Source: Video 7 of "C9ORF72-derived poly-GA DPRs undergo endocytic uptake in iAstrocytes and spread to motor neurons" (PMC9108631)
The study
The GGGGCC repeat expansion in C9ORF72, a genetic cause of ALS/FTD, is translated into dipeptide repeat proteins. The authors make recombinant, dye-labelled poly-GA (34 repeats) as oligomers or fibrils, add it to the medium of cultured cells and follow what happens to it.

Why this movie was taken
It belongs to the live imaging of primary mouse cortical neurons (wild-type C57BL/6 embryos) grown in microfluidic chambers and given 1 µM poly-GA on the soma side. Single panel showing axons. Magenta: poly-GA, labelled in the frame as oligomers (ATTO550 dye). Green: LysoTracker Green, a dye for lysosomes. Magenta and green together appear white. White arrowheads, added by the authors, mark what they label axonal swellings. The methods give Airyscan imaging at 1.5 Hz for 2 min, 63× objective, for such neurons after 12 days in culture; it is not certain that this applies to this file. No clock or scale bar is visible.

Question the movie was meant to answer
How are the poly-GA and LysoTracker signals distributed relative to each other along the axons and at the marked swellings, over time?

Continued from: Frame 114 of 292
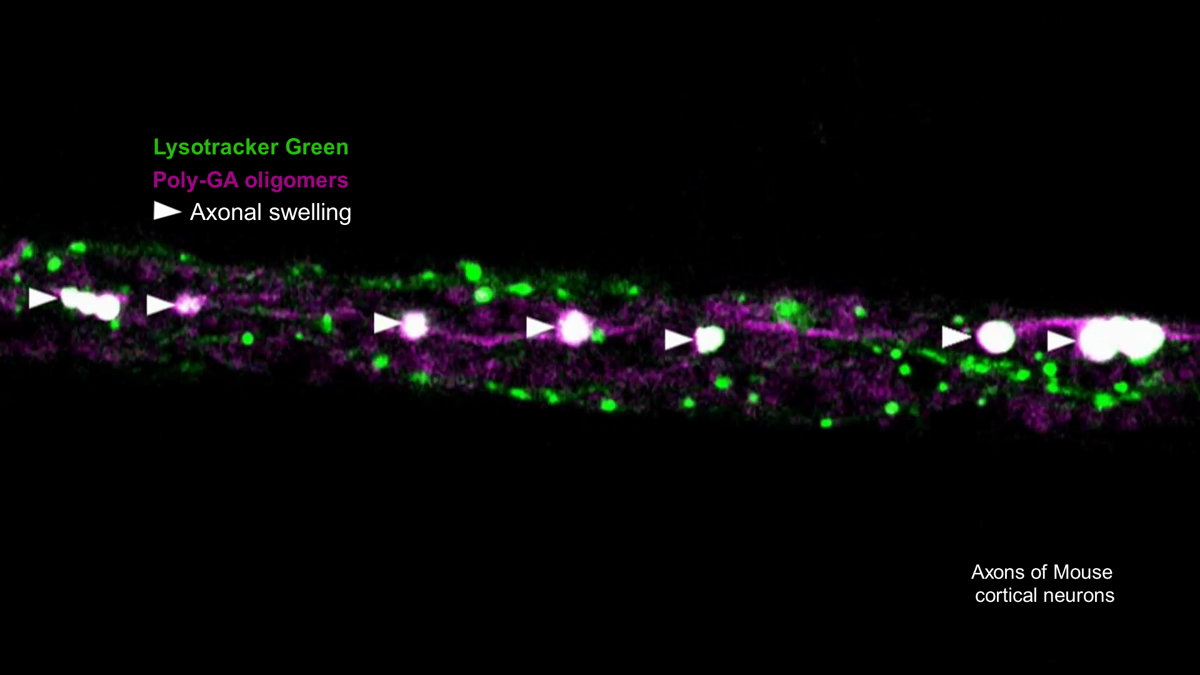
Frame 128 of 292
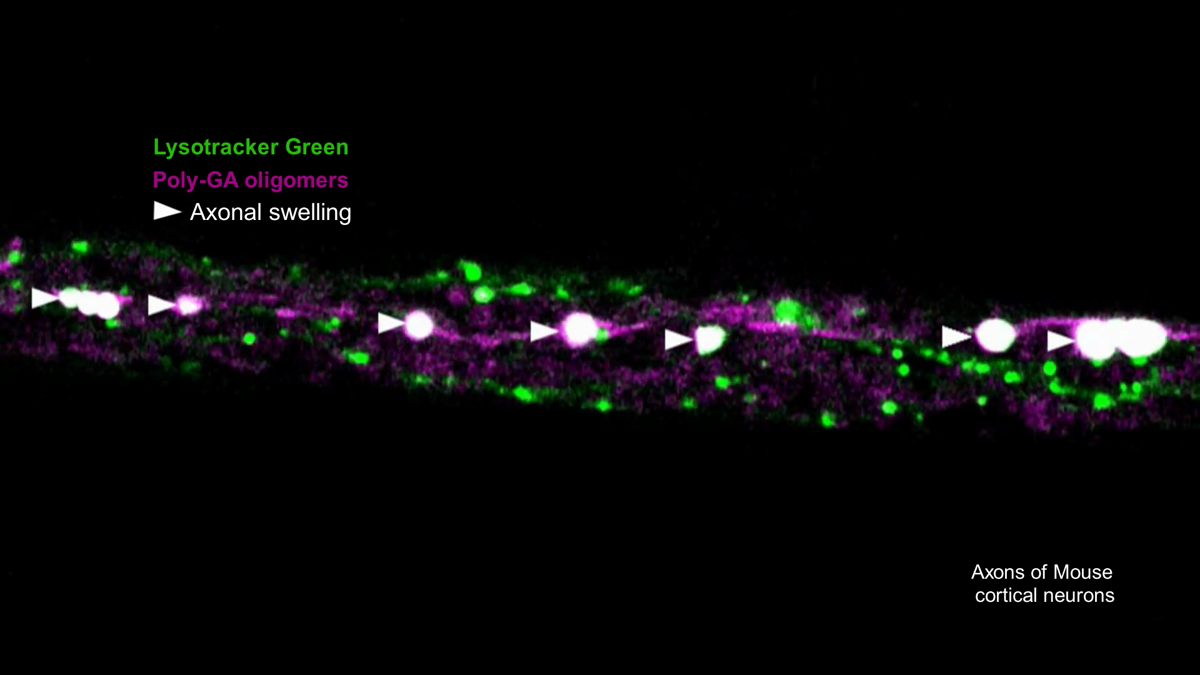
The axons pass acidic organelles between two nearly stationary ones along the lower edge, below the third to fifth swellings. One LysoTracker-positive punctum closes on the parked body nearer the third swelling. A second bulges from the other body, separates, runs the same way and overlaps the first body in its turn. Both arrivals end in a compact signal, so fusion is possible, but earlier pairs came apart after similar contact. The organelle that had been accelerating toward the second swelling now slows, with a brief stall, a typical pause in motor-driven transport. None of these carries clear poly-GA, while the small organelle parked below the sixth swelling keeps both signals.

The third and fourth swellings now creep together toward the fifth, which stays put, while the poly-GA thread between them persists. That strengthens the case that they share an axon that flexes or slides independently of its neighbours. The second swelling keeps its overlapping signals but flickers without a lasting recovery, so its brightness says little about its content.

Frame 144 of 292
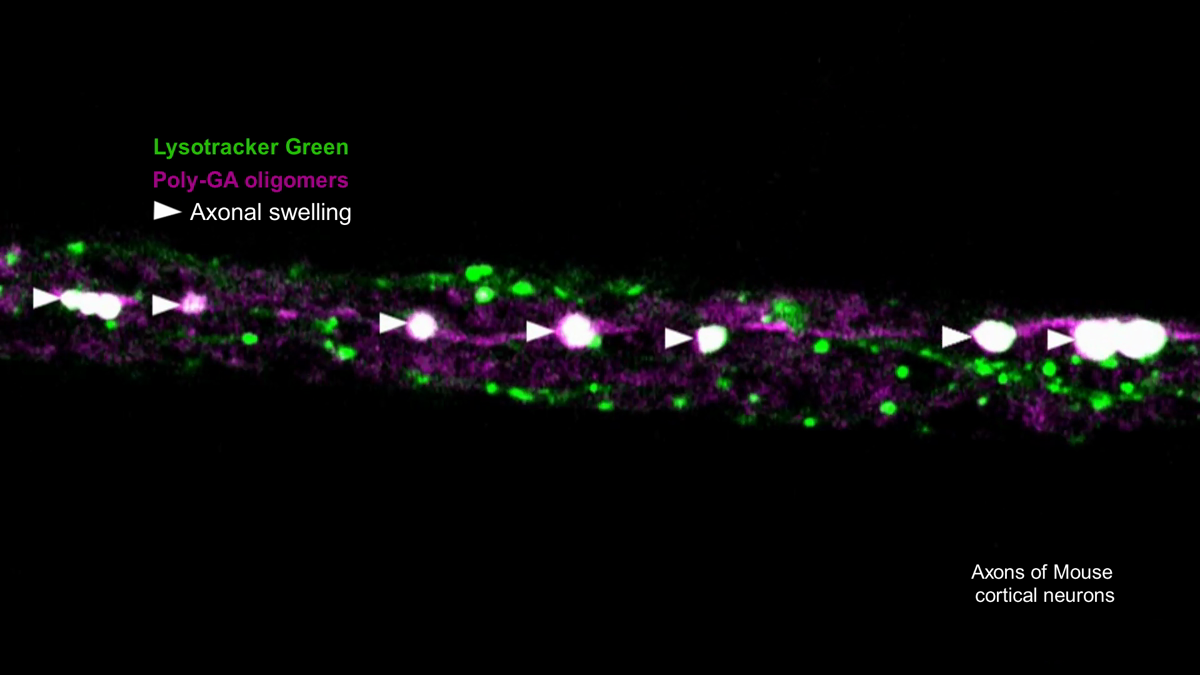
The axons settle last interval's fusion question mostly against fusion. Below the fourth and fifth swellings, an acidic organelle emerges ahead of a parked body, which is left dimmer, then continues past the next parked organelle on a sustained run. Nearer the third swelling, the compact LysoTracker signal formed by the earlier arrivals resolves into separate puncta. Stacked or tethered organelles explain both better than stable fusion, although brief exchange of contents cannot be excluded.

Before the sixth swelling, one of a close pair runs toward the fifth, backs up slightly, then resumes while its partner stays put. That fits opposing motors or a brief release from the microtubule. These travellers lack detectable poly-GA.

The large acidic body between the fifth and sixth swellings becomes dimmer and ragged, and the second swelling keeps flickering at its reduced level. Focus is a likely cause, so neither shows loss of acidity or peptide. The fourth swelling slips back slightly while the third keeps creeping toward it, so even these two do not move as one rigid piece. The other peptide-rich swellings hold their signals, without visible export.

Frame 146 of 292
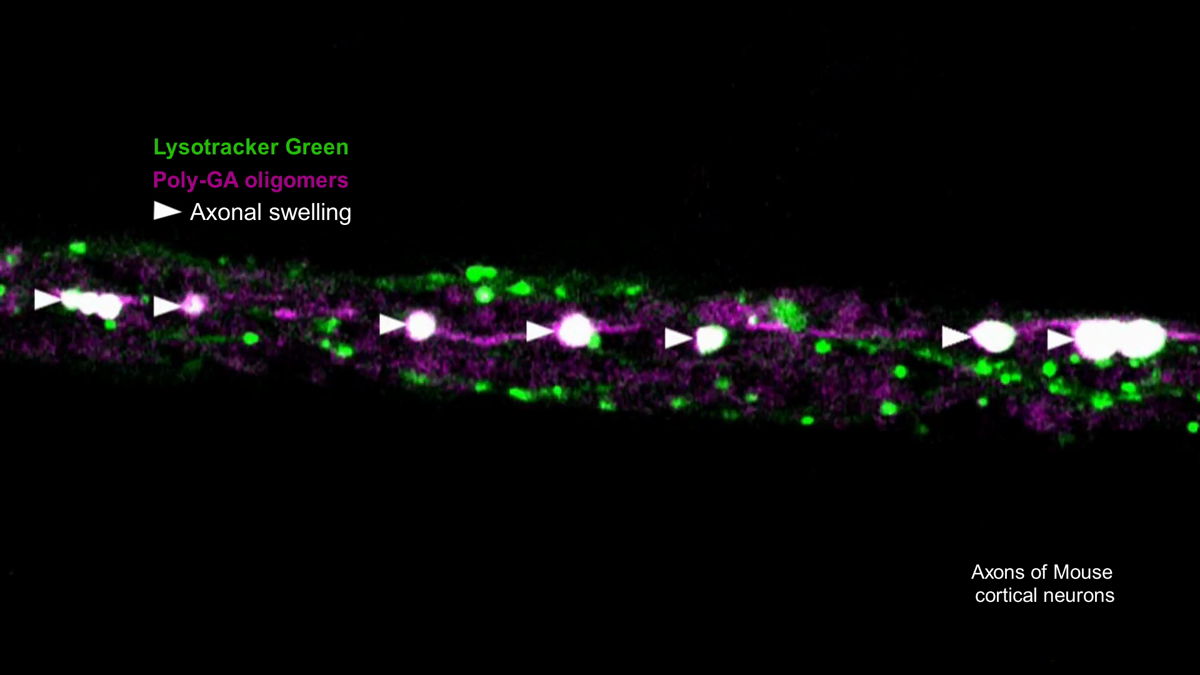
The axon beside the fifth swelling now shows what may be another acidic organelle carrying peptide. A small punctum positive for both LysoTracker and poly-GA stands out from the edge of the large acidic body and shifts toward the fifth swelling, mostly in the first step and then slowly. Both signals shift together, and poly-GA is strong at its final position, as if peptide travels inside or on an acidic carrier small enough for motors to move, like the ones seen near the sixth and seventh swellings. However, it lies against a poly-GA thread and peptide-rich patch, so it could also be a clear organelle overlapping stationary peptide. Continued movement away from the thread would separate these readings.

On the lower edge below the fourth swelling, a LysoTracker-positive organelle without clear poly-GA hops toward a parked elongated body, then slows, repeating the run-and-pause pattern. The second swelling brightens and partly dims again from one frame to the next, too fast to be a change in peptide or pH content.

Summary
These axons carry acidic organelles past compartments where poly-GA and acidic contents are retained together. No clock is visible, so times are frame numbers. The file shows one sequence of 146 frames twice, so frame 147 repeats frame 1 and nothing new follows.

From frame 1, seven marked swellings hold dense, overlapping poly-GA and LysoTracker signals, while fainter poly-GA lies along the bundle. Small LysoTracker-positive organelles run, pause and pass parked neighbours, mostly in one direction up to frame 63. Opposite runs appear by frame 76, and one organelle apparently reverses by frame 97, as expected if kinesin and dynein alternate. Several touching pairs later separate (frames 63, 83 and 144), favouring docking or overlap over stable fusion.

Most travellers lack detectable poly-GA, but a few small ones carry it. One crosses from the seventh swelling to the sixth (frames 55–63) and another runs and parks below the sixth (frames 98–101). The swellings persist but creep and change shape. Poly-GA threads suggest that some are beads on shared axons. A focus change at frame 103 sharpens the threads and dims the second swelling.

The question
The movie answers partly. Poly-GA and LysoTracker overlap strongly at all seven marked swellings throughout (frames 1, 49, 83, 114, 146), although the second is dimmer after the focus change. Elsewhere they mostly separate: threads and patches of poly-GA have little LysoTracker, and only about 3% of small acidic puncta exceed the local poly-GA background, against under 1% of random positions. The overlap is therefore concentrated in slow or stationary compartments, with a minority in mobile organelles. Equally bright acidic organelles with almost no poly-GA argue against simple dye bleed-through.

Saturation hides whether the peptide in swellings lies inside acidic organelles or beside them, and whether small amounts enter or leave. Another movie of this study resolves poly-GA in some swellings as many small puncta. Without untreated axons, the movie cannot show that poly-GA caused the swellings or slowed transport. In human neurons lacking the dynein adaptor JIP3, lysosome-filled swellings form and resolve over hours (PMC8748971), so persistence over this movie does not mean permanence.

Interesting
First, some acidic organelles carry peptide. The one that parks below the sixth swelling moves and stops with both signals over nearly empty background, and keeps both to the end. I am confident of this case, fairly confident of the one crossing to the sixth swelling, which follows a faint thread, and less so of the punctum near the fifth (frame 146), which lies against a thread. Whether they left a swelling or passed it is unknown. Faster unsaturated imaging with LAMP1 or Rab7 labels, and kymographs of single axons, would test it.

Second, swellings drift independently. From frame 1 to 146 the sixth creeps toward the fifth, while the third and fourth shift the opposite way and the fifth barely moves. Slow transport of bulky contents or axon flexing could explain this. I am confident of the movement, not its cause. Sparse membrane labelling with a microtubule marker, with and without dynein inhibition, would help.

Third, poly-GA threads with little LysoTracker connect some swellings (frames 83, 114, 146). They could be peptide in the axoplasm, in non-acidic carriers or on the axon surface. I am confident of the threads, not their compartment. Photobleaching, a membrane-impermeant quencher and electron microscopy could separate these readings.

